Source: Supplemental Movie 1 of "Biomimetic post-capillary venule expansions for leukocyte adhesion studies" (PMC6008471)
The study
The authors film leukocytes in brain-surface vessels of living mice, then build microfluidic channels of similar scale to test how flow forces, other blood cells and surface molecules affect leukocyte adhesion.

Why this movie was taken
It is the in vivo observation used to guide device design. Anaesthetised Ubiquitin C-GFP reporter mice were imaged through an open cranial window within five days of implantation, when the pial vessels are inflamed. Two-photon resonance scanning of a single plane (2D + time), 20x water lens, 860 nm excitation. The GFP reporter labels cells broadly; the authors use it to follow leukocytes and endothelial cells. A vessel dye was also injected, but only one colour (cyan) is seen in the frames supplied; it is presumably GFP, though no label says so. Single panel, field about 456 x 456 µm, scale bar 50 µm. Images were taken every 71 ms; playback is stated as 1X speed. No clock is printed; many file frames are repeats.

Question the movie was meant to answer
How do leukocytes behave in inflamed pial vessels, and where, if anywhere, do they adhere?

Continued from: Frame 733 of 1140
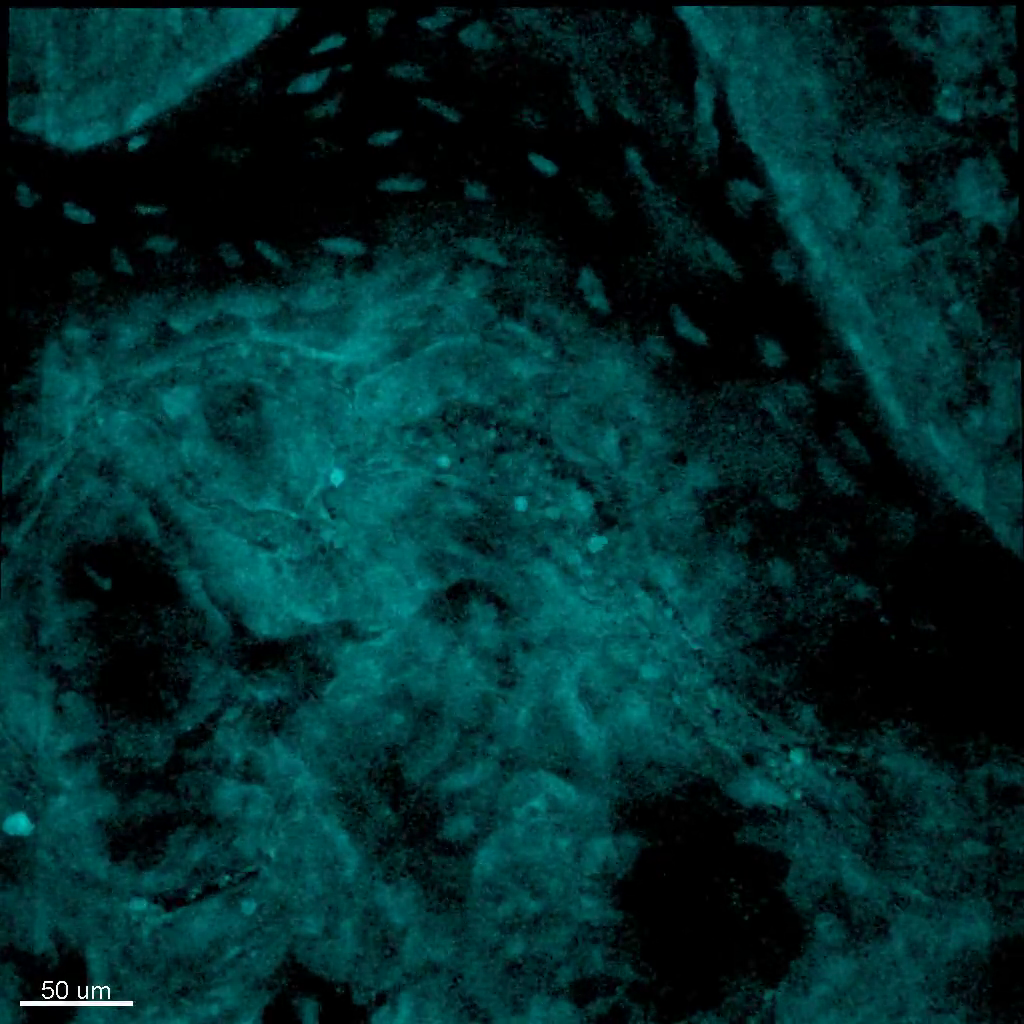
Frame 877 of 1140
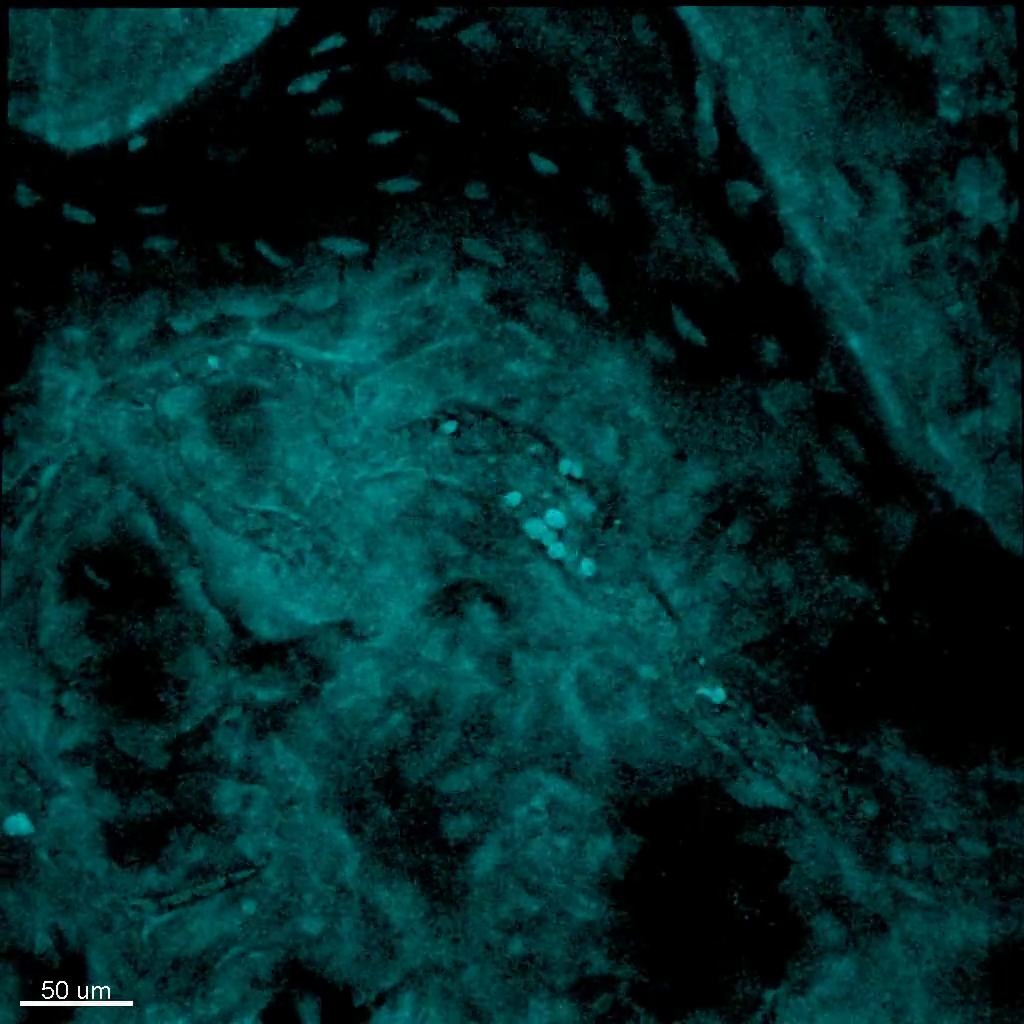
Leukocytes pass through the small vessel in pulses, and from midway one of them stays. A cell settles on the outer-wall spot at about frame 767 and is still there at the end, roughly 4 s later, with about 1 µm of movement; from about 843 a second cell is usually pressed against it on the upstream side. Further along the same wall a row of three or four holds from about 803, loses cells and is gone by about 855, so it lasts a few seconds at most.

The lumen beside them fills and empties. The half-dozen cells there first extend into a broken train reaching far downstream, while several others appear in the upstream haze. The train clears, the bend refills to about ten cells, falls to three or four, and ends with a tight clump of about five by the inner wall plus the outer-wall pair. Wall lines and granular lumen persist during the clear phases, so flow removed these cells rather than defocus hiding them.

Slow or arrested cells on the wall and fast cells beside them fit adhesion that is local and reversible, though pulsed delivery could also bring cells as clumps. The downstream spot again holds a small cluster, then clears. A curved, bent pair now lies about 80 µm beyond the clump; flow or motion during scanning may have distorted it. The dim mid-vessel cell remains fixed.

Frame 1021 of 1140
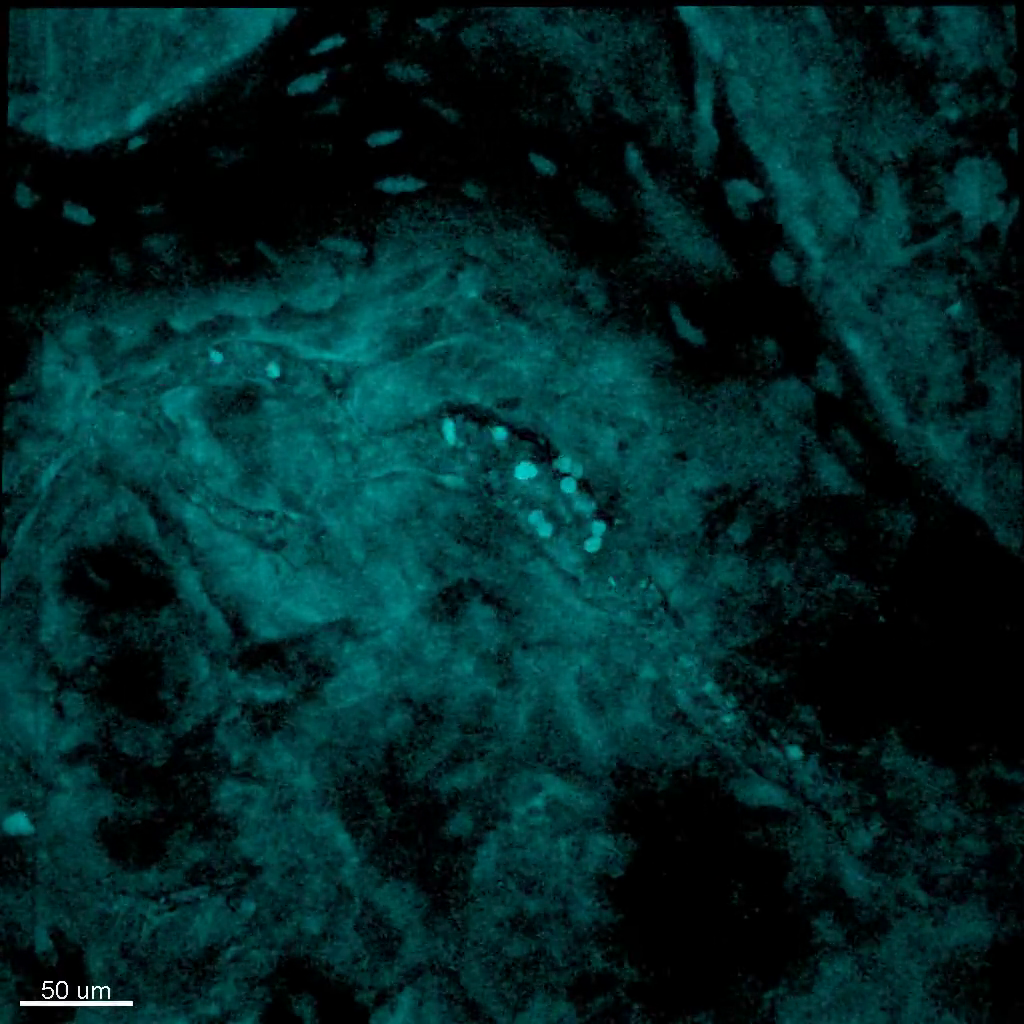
A close pair of leukocytes is retained on the outer wall of the bend while most others come and go. The downstream member keeps its place throughout, within about 3 µm. Its upstream partner lets go near frame 941 and a cell then moves down the wall, covering only about 3–13 µm per image, roughly 100 µm/s, as a fast roller would; by about 955 another leukocyte has taken the empty place. Loss and replacement at the same spot show that this is the blood side of the wall, and they suggest patches where capture is favoured. The lasting cell is probably arrested through integrin bonds, while its neighbours are held more weakly.

Further along the same wall another touching row forms near frame 990 and stays to the end of the interval, about 2 s, drifting only a few micrometres. By contrast, a downstream trio and later a pair just past the bend are gone by the next sampled image, as carried cells would be.

Supply continues: leukocytes gather at the branch mouth, and the bend refills to about ten. An elongated cell at the mouth and two in an upstream vessel fit passage through narrow feeders, though scan motion can stretch cells.

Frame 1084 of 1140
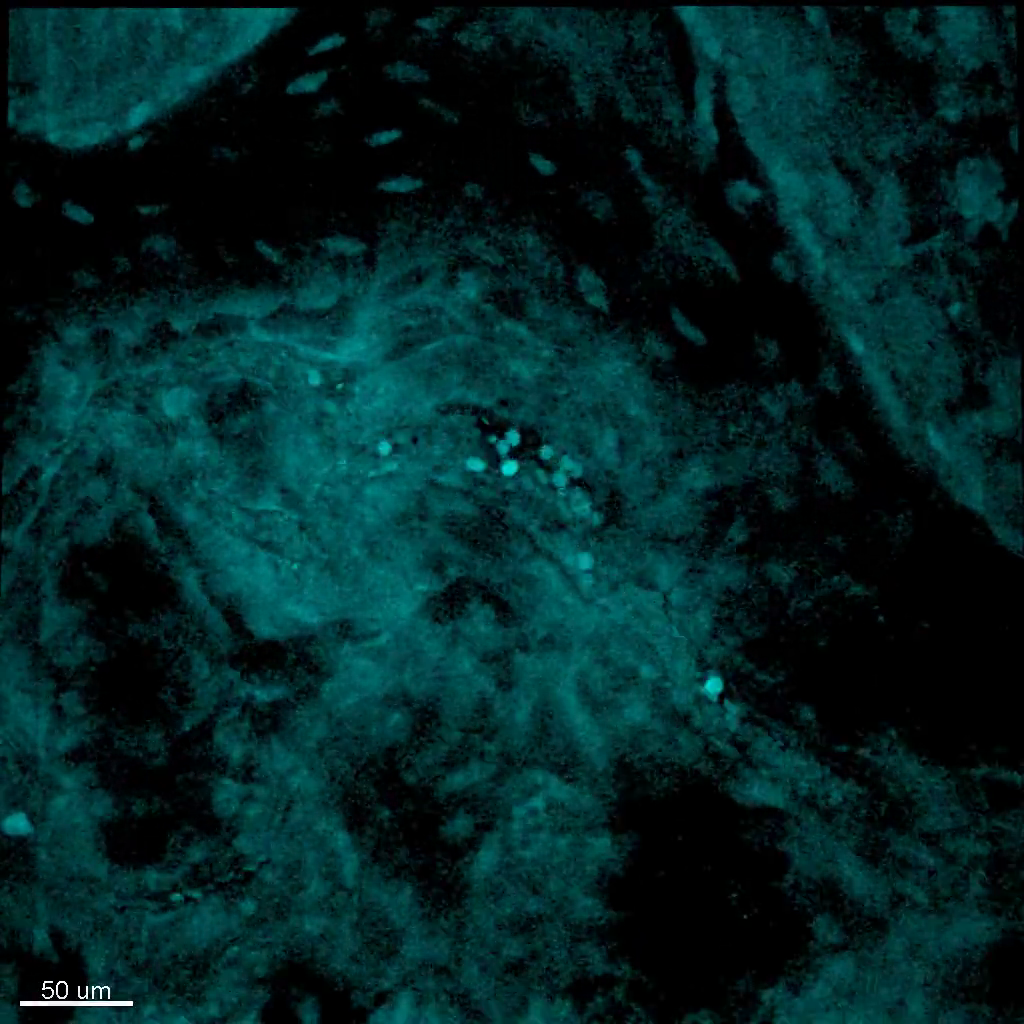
The bend shows real retention alongside rapid traffic, and a second, shorter hold occurs downstream. The close pair by the outer wall keeps its place within about 3 µm in image after image, while its neighbours fall from about ten cells to four and recover to about a dozen, many near the branch mouth. Seconds without movement beside blood moving near 1 mm/s imply arrest, probably through integrin bonds. However, in pial vessels a cell is usually called adherent only after 30 s (PMC3610295), a standard that this stretch of about 4 s cannot test. A cell beside the pair disappears and one later returns within a few micrometres, suggesting local exchange. The row further along the wall breaks up soon after frame 1025.

About 115 µm beyond the pair, where the vessel is narrow again, two touching leukocytes stop against the outer side in 16 consecutive images, about 1031–1061, or roughly 1.1 s. They shift only about 3 µm, then slide on and are carried away. Single cells later pause at the same spot for a few images. Retention downstream is thus real but shorter and rarer than at the widening. Bright cells still appear in the upstream feeders, maintaining supply.

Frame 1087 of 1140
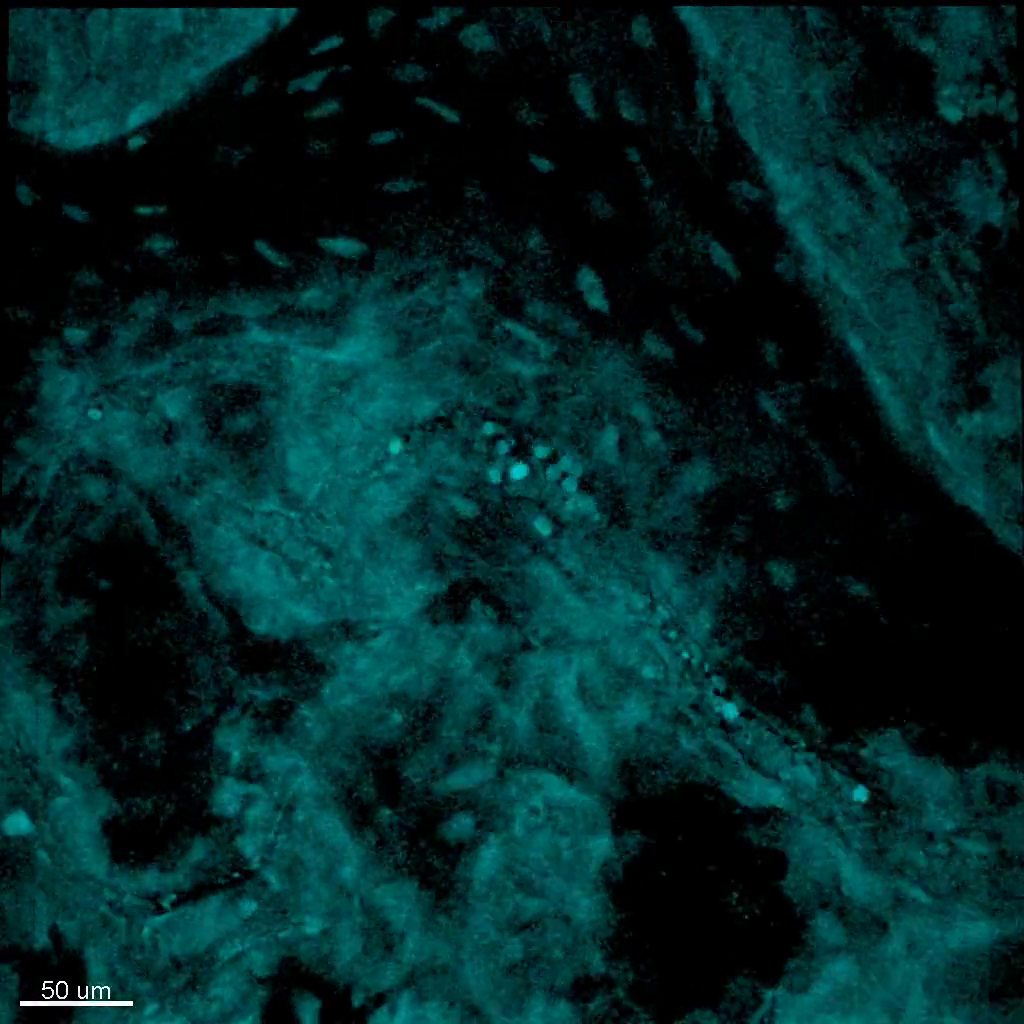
Fast carriage and slow movement now run side by side in the same small vessel. Two leukocytes, one just beyond the bend and one at the downstream spot, probably each advanced about 80–90 µm, because two now lie at similar spacing that far ahead. That matches carriage in the flow, so the cell now near the downstream spot is likelier a replacement than one that stayed; a 13 µm creep by the original cell cannot be excluded. The pair that had paused there has already gone, so this swap shows only that the spot does not hold every cell that reaches it.

At the branch mouth, by contrast, two leukocytes appear to move only about 4 and 9 µm downstream, and one in the feeder about 5 µm, as expected of rolling or slow passage through narrow lumens. The outer-wall pair remains within a few micrometres, still consistent with arrest. The shifting focus adds spindle cells and exposes more of the downstream lumen, but fixed spindle cells show no comparable sideways drift.

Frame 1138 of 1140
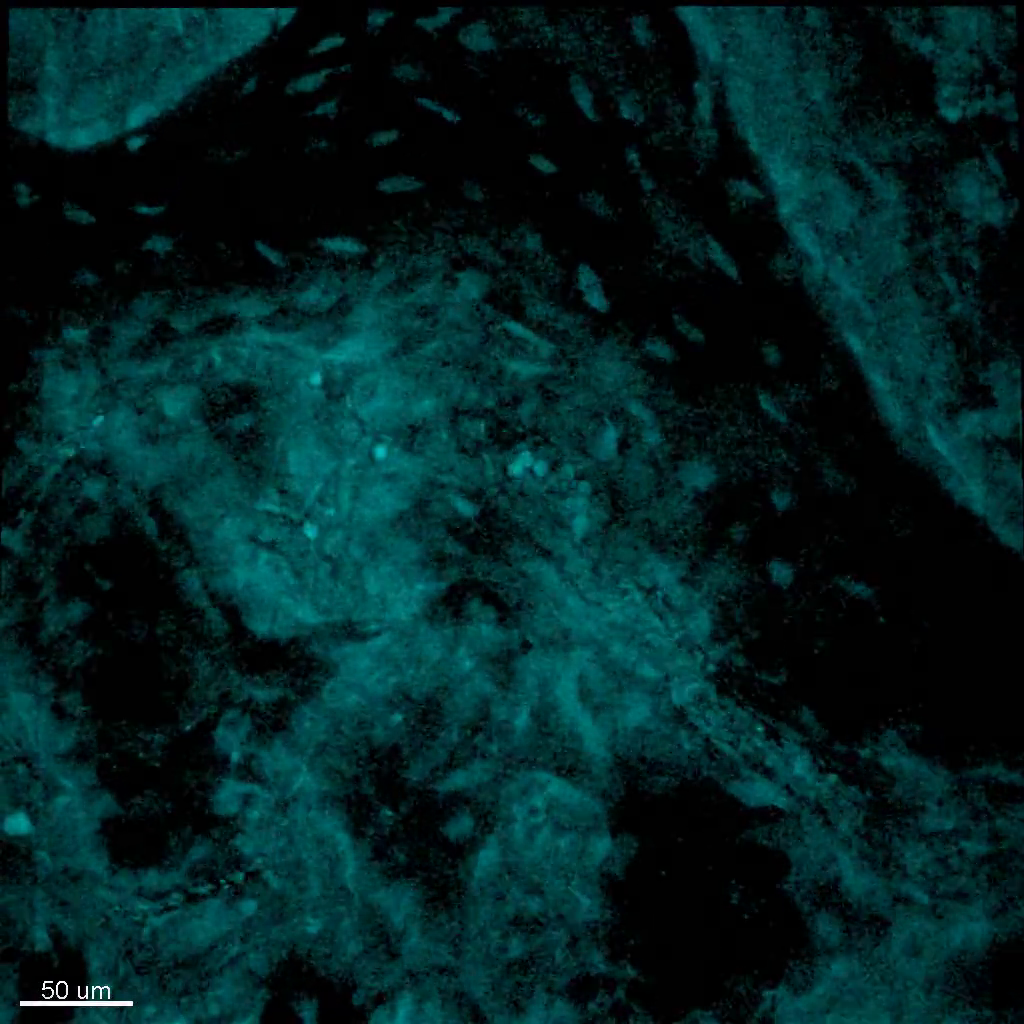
Leukocytes are still being delivered through the small feeders as the movie ends, but most of this interval cannot test adhesion because the bend left the imaging plane. While spindle cells sharpened over it, bright cells kept appearing and vanishing in the downstream stretch, so traffic continued. In the upstream haze, one elongated cell lay along a narrow channel, fitting passage through a tight lumen, and a rounded one showed briefly elsewhere.

As the plane returns, three or four leukocytes touch near the branch mouth, and three more lie spread through the feeders. The cluster could be held or newly arrived. The outer-wall pair cannot be identified confidently, so whether it stayed, left or is still out of plane is open. The downstream lumen is granular but clear of bright cells, so nothing is lastingly held there.

Overall, the movie supports foci of temporary adhesion on the wall where narrow feeders open into a wider bend, lasting from a fraction of a second to several seconds, with rapid carriage beyond. Whether expansion flow, red-cell crowding or local endothelial activation favours this site is not resolved.

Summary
Narrow branches feed leukocytes into a small pial vessel, probably a venule, that widens from roughly 20 to about 40 µm at a bend and narrows again. Most cells are carried through at around 1 mm/s (frames 9–19, 473–475), but the outer wall of the widening repeatedly captures a few. One cell was held there from about 31 to 161 (4.6 s), while a row further along the wall crept at 3–4 µm/s until about 112. From 161 to 323 the same spot was used in stays of about half a second, and a crowd of more than a dozen was largely swept away at 207–211. It was held again from about 323, and was occupied until 518 except where defocus hid it, then at 637–697 (2 s) and from about 767 to 1087 (11 s), latterly as a pair whose upstream member left near 941 and was replaced. Rows also held further along that wall at 453–469, 803–855 and 990–1025, and a group crept along the inner wall at about 12 µm/s at 615–659. Around 490–493, 610 and 1089–1133 the bend was out of focus, so its emptiness was not release. Supply continued at 1138. Times are frame numbers, converted at one 71 ms image per two frames; the movie lasts about 40 s.

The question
The movie answers it well for place, less for mechanism. Leukocytes adhere transiently, mainly on the outer wall just after the lumen widens, for a fraction of a second to several seconds, beside fast traffic that does not stop. Release and recapture at one spot (161–323, 518–637, 941–955) show that the bound cells are inside the lumen. A weaker site lies about 115 µm beyond, where a pair held for 1.1 s (1031–1061). The 30 s usually required to call pial adhesion firm (PMC3610295) was not shown. In microchannels, leukocytes reach the wall best just beyond a 25–50 µm expansion, helped by red-cell aggregation (PMC2740820), which fits this site. Here, molecules, shear and red cells were not measured, so local endothelial activation could equally explain it.

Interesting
1. Leukocytes travel in clumps, trains and touching pairs (207–211, 471–475, 877). Slowed cells may hold up followers, cells may tether to one another, or branches may deliver pulses. A bright pair probably left the wall together at 471–473 and stayed paired in the flow. Bunching is fairly certain, its cause is not. Faster volumetric imaging of the feeders and bend, with and without L-selectin or PSGL-1 blockade, would separate these.

2. Cells at the same wall move at very different speeds: nearly none (767–1087), a few µm/s (19–105), about 12 µm/s (615–659) and about 100 µm/s (941–951). This range suggests different bond types or numbers, from selectin rolling to integrin arrest. The speeds are measured, the bonds are guessed. Blocking ICAM-1 or the selectins during imaging would test it.

3. A few rounded bright cells beside small vessels stay fixed almost throughout, including one at the field's edge and one just outside the flowing lumen at mid-vessel. They may be perivascular macrophages or cells that have left the blood. Their immobility is clear, their identity is not. A lumen dye in z-stacks, with CD206 and Ly6G labelling, would distinguish macrophages from neutrophils.

